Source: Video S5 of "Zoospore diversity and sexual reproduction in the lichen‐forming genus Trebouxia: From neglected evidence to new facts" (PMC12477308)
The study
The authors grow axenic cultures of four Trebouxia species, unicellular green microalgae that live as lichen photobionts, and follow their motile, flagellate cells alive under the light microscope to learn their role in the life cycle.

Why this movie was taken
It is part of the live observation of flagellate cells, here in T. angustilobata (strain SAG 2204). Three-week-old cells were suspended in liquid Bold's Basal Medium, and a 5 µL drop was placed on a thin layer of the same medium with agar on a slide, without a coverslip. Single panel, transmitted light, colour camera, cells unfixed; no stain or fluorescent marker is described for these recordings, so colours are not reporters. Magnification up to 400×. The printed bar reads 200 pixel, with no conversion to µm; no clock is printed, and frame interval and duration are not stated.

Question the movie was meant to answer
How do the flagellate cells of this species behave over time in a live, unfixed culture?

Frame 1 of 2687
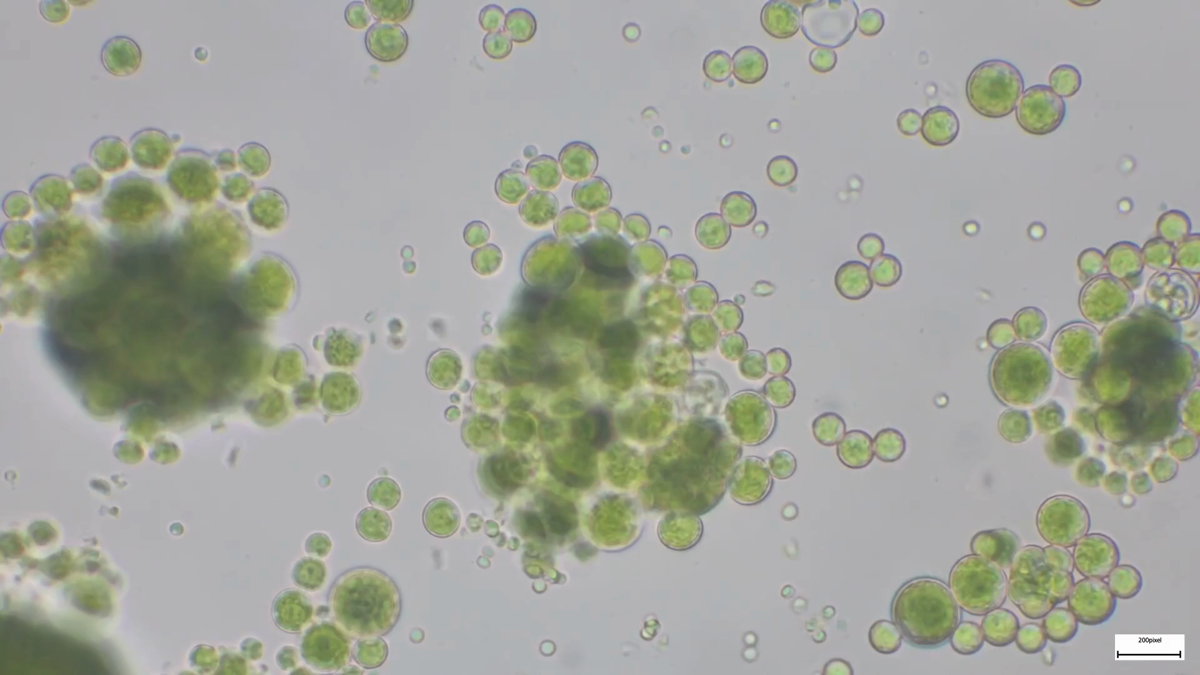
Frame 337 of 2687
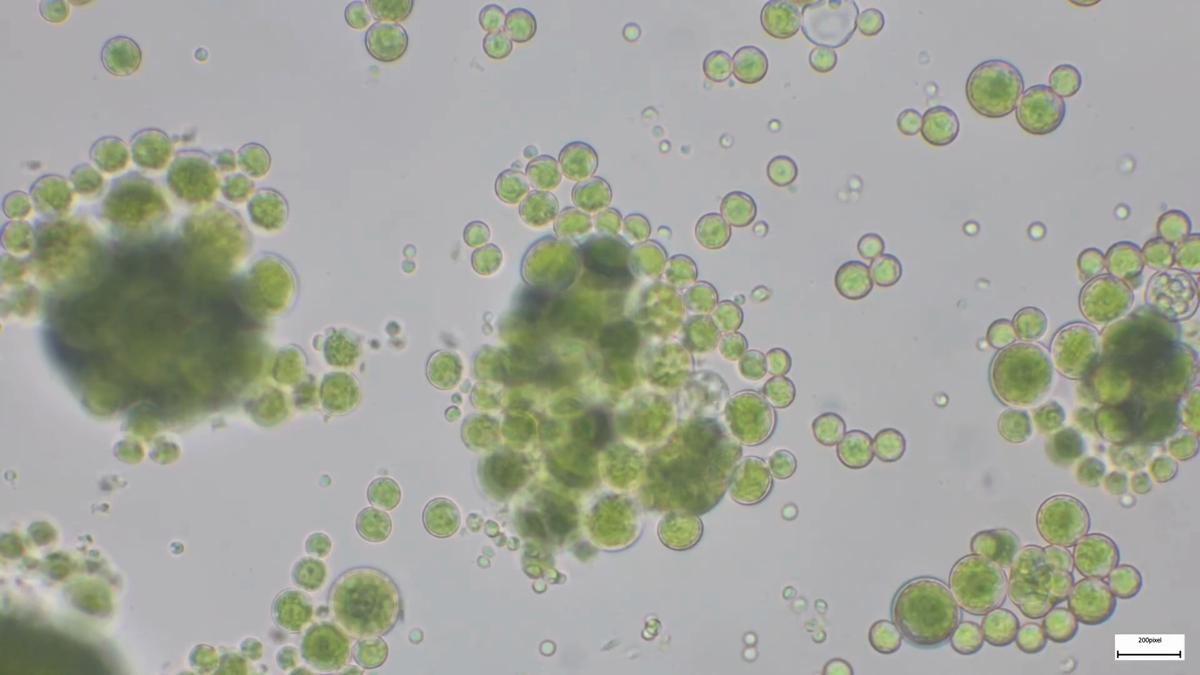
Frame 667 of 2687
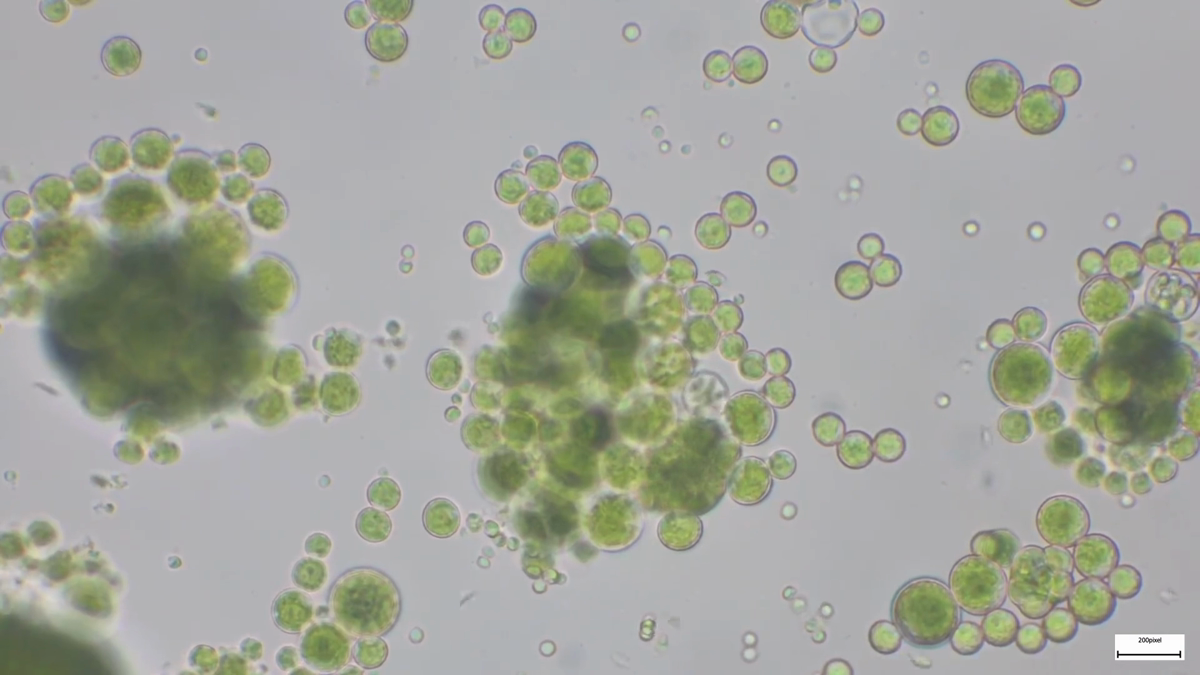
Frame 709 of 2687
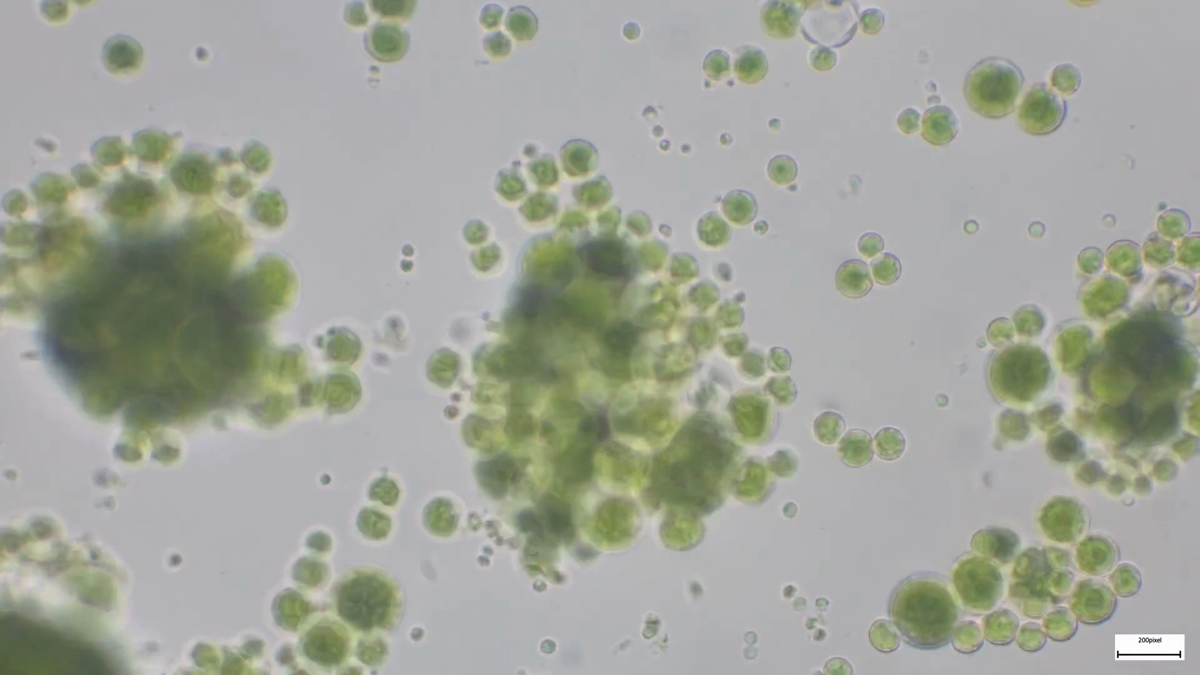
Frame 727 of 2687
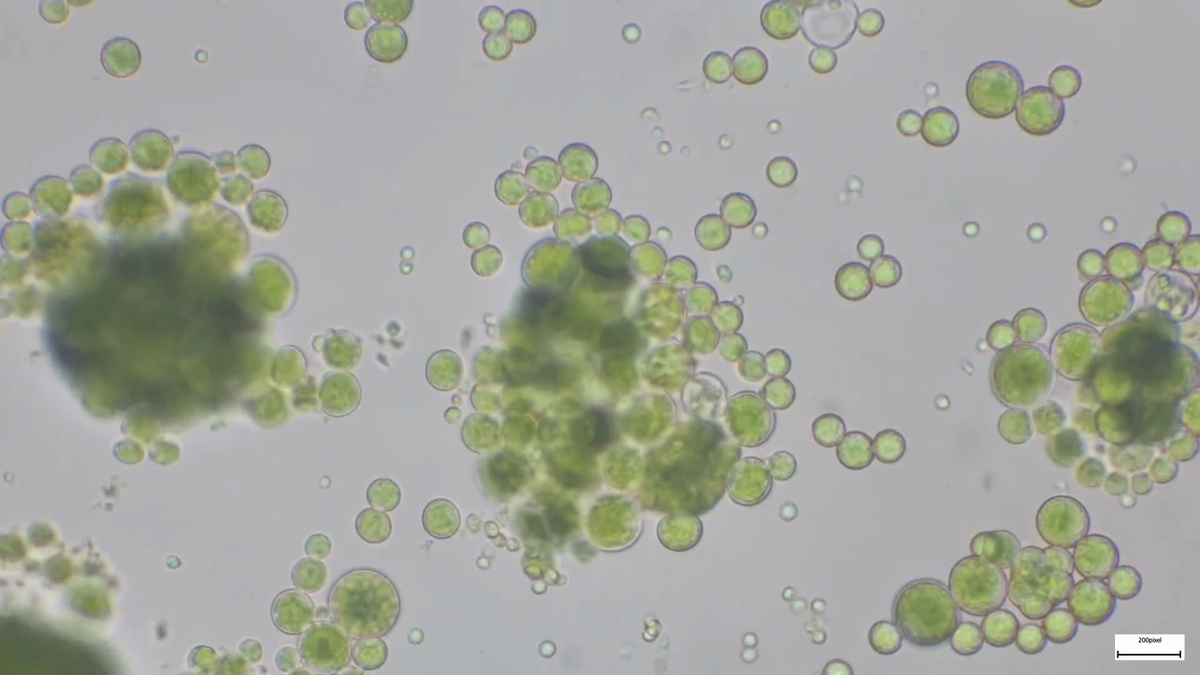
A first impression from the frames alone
One small elongated body may creep slowly round the right-hand aggregate for the whole movie, a possible second joined pair or slow flagellate cell. In almost every close-up sample, an elongated or irregular body lies in this water, and its positions follow an ordered path. It is above the two small walled cells in frames 1–307, beside them in 384–614, and along the large cell's free flank in 667–1073. It lies below the tiny fixed sphere's level in 1150–1380, and farther down in 1456–1993. By 2299–2376 it is at the blurred, fixed smudge, with similar bodies just below in 2606–2683. My notes treated these as different passing swimmers, but random visitors should not line up in sequence. If it is one body, it covers only about ten of its own lengths in over 2,000 frames, while single swimmers cover about one length per five frames. The probable gamete pair off the central aggregate shows the same slow travel, turning and varying outline, so a second pair pulled by opposed flagella is possible. A weakened or single sticky cell, or passive drift in the film, would also fit. The tiny sphere nearby stays fixed, but it may be stuck to the agar.

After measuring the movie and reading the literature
One alga tumbles slowly across the whole movie
In this one movie, a small flagellate-like body stays near one clump of algae throughout, turning over and ending about eleven of its own lengths from its start while others dash past, and nothing shows that it is two cells joined.

What could not be tested comes first. Flagella are not resolved, only every fifth frame was available, and no dead cell was measured for comparison. The cause of the behaviour is therefore open.

The first reader suspected that scattered views of a small body near the right-hand aggregate were one object. That holds for this one body in this one movie. A continuous band of detections runs from frame 1 to the end, and linking gives 529 of 538 kept frames. At least four linked frames during refocusing are mis-centred, and a whole-field tracker broke the path into pieces. Identity is weakest at 361-396, where it meets another swimmer. It starts above the large walled cell, reaches its free flank by about 450, drops below the tiny sphere by about 1200 and ends beneath the smudge.

It travels slowly: 211 px net, or eleven lengths, with a median step of 5.1 px. Fast visitors step about 29 px, though they were selected in a way that favours fast cells. Its axis turns by a median of 29 degrees per five frames. It stalls in 600-1040, bursts in 1040-1200 and moves back 20 px in 1900-1970.

Drift gives a mixed answer. One speck moved 25 px downward late on while the body moved 33, but the two halves of that interval do not match, and another speck barely moved during the burst. Flow may contribute; it does not explain the whole path.

The pair reading is not supported, nor excluded. Size matches single visitors in two of three focus periods; in 1251-2400 the body is broader, which counts against a single cell unless its depth differs. Sharp views often show one spindle, a few frames show two parts, and no merging or settling is seen. The S7 body beside its large cell rounds up in place, but that fusion is of the same-side type. One other clear slow tumbler was seen in this movie. S6 and S7 gave only short slow tracks, unchecked by eye.

The paper places an opposed fusion in S5 without saying where. Figs 6 and 7 and the supplement text do not show this body. The protocol passages add no tracks, and searches found no closer case. I read it as a single slow flagellate cell, about 60% likely: a real observation of modest interest.

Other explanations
1. Opposed gamete pair or fused four-flagellate cell: 20%. For: the broader outline in 1251-2400, a few two-part outlines, little net travel with turning, and the S5 caption names a fusion with opposed flagella. Against: no stable two lobes, no four flagella seen, single-cell size in 2 of 3 periods, no visible merging or settling. The S7 body near the Fig. 6 arrowhead site stays in place and rounds up, but that is 1 event of the same-side type, so it is a weak guide to opposed pairs.
2. Passive drift of a weak, dead or inert body: 13%. For: of 2 specks tracked, speck A moved 25 px downward in 2200-2687 against the body's 33 px; a third, untracked speck also moved down in about 1721-2081. Against: the two halves do not match (15.5 against 6.4 px, then 7.8 against 21.7 px); speck C moved about 3 px while the body moved 63 px in 1040-1200; the body reversed in 1900-1970. Specks may lie at another depth.
3. Different visitors or an identity swap mistaken for one body: 7%. For: the encounter at 361-396, broken automatic tracks, mis-centred frames at refocusing. Against: a slow body is present on both sides of each gap.

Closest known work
Nearest opened: PMC12477308, the source paper. Same: this preparation and species; motile cells that later settle; fusion with opposed flagella stated for S5. Left as new: only the measured path of one slow tumbling body in S5.
PMC12835649 (opened, selected passages): the same group's protocol for the same preparation; mentions motility and gamete fusion; no slow tumblers or tracks in those passages.
PMC7006616, Chlamydomonas tracking (not opened, listing only): automated tracking in a different genus.
PMC11554144, Phytophthora zoospores (not opened, listing only): run-and-tumble swimming in an unrelated organism.
That weak or partly deflagellated algae slow and tumble is recalled general knowledge, not tested against a paper here.

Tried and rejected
- First crop started too low and seemed empty in frames 1-361; a higher crop and tracking showed the body.
- A background script returned nothing and was rerun.
- Broader outline in 1251-2400 as proof of two cells: not accepted, since it follows the focus change and is mostly gone later; not explained with certainty.
- Slow whole-field tracks at aggregate edges are not all cells: the one near (517,290) is mostly edge signal.
- Passive flow as sole cause: not accepted because of 1040-1200, though flow may explain part of the late path.
- A third small speck, moving down at about 1721-2081, gave no track.
- Not run: flagella count (unresolved), turning of a non-living control body, tracking of S8, tracking at every frame.

